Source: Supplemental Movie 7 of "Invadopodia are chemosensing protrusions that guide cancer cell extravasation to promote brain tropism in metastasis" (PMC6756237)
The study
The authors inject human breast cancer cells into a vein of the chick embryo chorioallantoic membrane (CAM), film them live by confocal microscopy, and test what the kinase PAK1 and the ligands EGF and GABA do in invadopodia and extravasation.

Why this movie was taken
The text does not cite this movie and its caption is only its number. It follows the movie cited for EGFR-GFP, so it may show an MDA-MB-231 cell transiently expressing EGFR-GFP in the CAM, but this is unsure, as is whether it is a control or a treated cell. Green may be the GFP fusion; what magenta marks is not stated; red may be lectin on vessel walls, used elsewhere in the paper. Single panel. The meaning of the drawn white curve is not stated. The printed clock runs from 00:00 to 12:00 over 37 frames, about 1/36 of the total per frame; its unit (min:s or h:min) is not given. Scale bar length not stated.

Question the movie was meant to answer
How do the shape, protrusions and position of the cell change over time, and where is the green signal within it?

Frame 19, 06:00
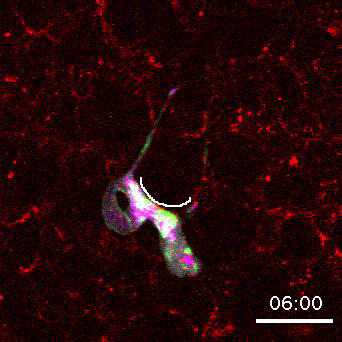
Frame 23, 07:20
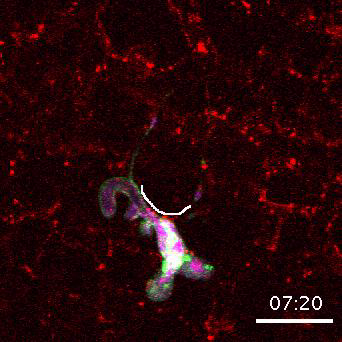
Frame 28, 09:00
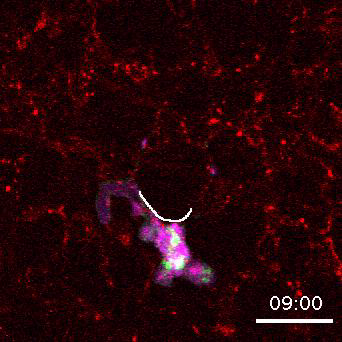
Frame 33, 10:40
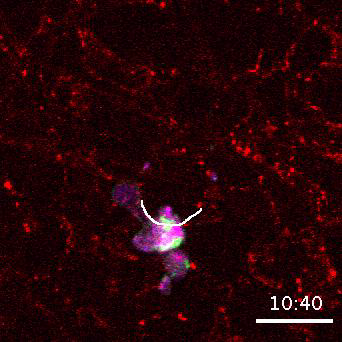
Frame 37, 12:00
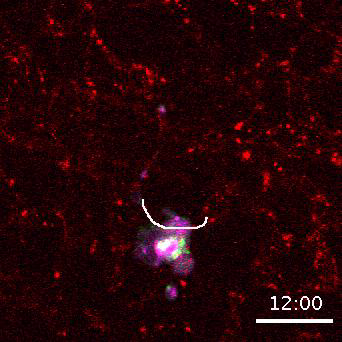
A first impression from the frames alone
A fluctuating protrusion crosses the traced margin after the leading branch is given up. Frames show a small tip beyond the curve at 09:20 that widens by 10:40, becomes smaller by 11:20 and is broader and dimmer at 12:00. The spur route has by then been abandoned. In this model a narrow breach is known to precede transit of the cell body. The fluctuation suggests a reversible attempt at exit, possibly at a permissive wall site and not at the leading tip. Crossing in depth is not shown.

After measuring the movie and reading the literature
Cancer cell knob crosses traced wall, partly retracts
In one filmed cancer cell lodged in a chick blood vessel, a small knob grows past the line drawn at the vessel wall, shrinks and spreads again; the authors already arrow this knob as a breach and report that such knobs can retract, and whether it really left the vessel cannot be seen.

Exit from the vessel is not shown: the test it needs, a section in depth, cannot be made from this file, and the Methods point to maximum projections of z-stacks. What follows concerns one protrusion of one cell.

The in-plane event is real. Before 09:20 almost no cell signal lies beyond the authors' traced wall line (0 pixels in 5 of 7 frames, under 10 in the other two). It is there in 9 of 9 later frames: 34 pixels at 09:20, 274 at 10:40, 118 at 11:20, 195 at 12:00. The line is redrawn in each frame, so I used a fixed arc carried only by tissue drift, and the height of the cell edge with no line. Growth and shrinkage hold in both. The last widening holds with the arc but depends on threshold in the edge test. The first reader's 'dimmer' is weak, and 'after the leading branch is given up' is loose: the thin spur had gone, but the upper-left lobe was out until 10:40.

The interpretation is partly supported. Fig. 7e uses this cell and arrows this protrusion at 10:00 and 11:00 as an invadopodium breaching the endothelium. Fig. 4d-f report retraction, in 58% of invadopodia-forming MDA-MB-231 cells. In 1 of 5 other movies opened, Movie 2A, a tip also advances and retreats repeatedly. So a reversible protrusion is expected here. Only the later shrinkage and widening in this cell are absent from the passages I read. A lobe above or below the tissue post remains a strong rival, since the cell is rounding up and losing area. A permissive site, an exit attempt and any cause are untested.

The paper describes EGFR-GFP at the breaching protrusion, most prominent at 11:00. At matched magenta brightness, green in the knob is below the core in 9 of 9 frames and below the left lobe in 8 of 9, but below the distal lower lobes in only 6 of 9. My first comparison gave 9 of 9 for the lower lobes and did not survive a cleaner region. I claim only that enrichment over the core is not seen, in display-scaled, partly saturated images of one cell.

The nearest paper is the source itself. Related CAM work and modelled protrusion-retraction cycles make the behaviour ordinary. Verdict: real, mostly pointed out by the authors, exit unproven. Sections at 10:40 and 11:20 would decide it.

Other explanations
1. Bleb or lobe lying over or under the tissue post inside the lumen, seen in projection, about 30%. For: rounded knob; the cell is lobed and rounding up (eccentricity 0.92 at frame 29, 0.40 at frame 37); green is low relative to the core. Against: starts narrow at one place; the authors, who had the stacks, call it a breach. No z data can decide.
2. Cell rounding or deteriorating, the knob a by-product, about 8%. For: magenta area falls from 4043 to 2725 px over frames 29-37 and fragments separate. Against: the core stays bright, and bleaching or depth change also lowers signal.
3. Artefact of curve redrawing, drift or focus, about 2%. Against: fixed-arc and curve-free tests, flat sharpness.

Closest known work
PMC6756237 (opened, source): nearest. Same cell and protrusion, arrowed as a breach; retraction quantified in other cells. Left as new: only the later shrinkage and widening of this one protrusion.
PMC5413977 (opened by passages): breast cancer cells in the same CAM model carry LPP at protrusions before and after breach; no reversible protrusion in the passages read.
PMC8786978 (opened by passages): model of invadopodia; names protrusion-retraction cycles; no vessel.
PMC4277486 and PMC13529746 (opened by passages): zebrafish extravasation; passages found do not describe a reversible cancer-cell protrusion.
PMC10605924 (title and abstract only): long protrusions through basement membrane in vitro.

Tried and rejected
First automatic curve tracing failed where the curve crosses the bright cell (frames 32-34) and was replaced by a least-cost path. Curve redrawing, drift and gross focus change were tested and do not explain the growth and shrinkage. My earlier finding that the knob has less green than the lower lobes in 9 of 9 frames did not hold: that comparison region began at y=248 and probably took in bright core. Starting it at y=256 gives 6 of 9 frames below 1 (mean-based ratios 0.31-1.71, median 0.72), with frames 31, 33 and 35 above 1. I withdraw a general deficit and keep only 'not enriched over the core' (9 of 9, median 0.44). Display is partly saturated, which limits even that. Green drops in one step between frames 24 and 25 (437,000 to 275,000), probably a setting change, so green was compared only within frames. The rough area measure of Movie 2A was replaced by drift-corrected tip height.

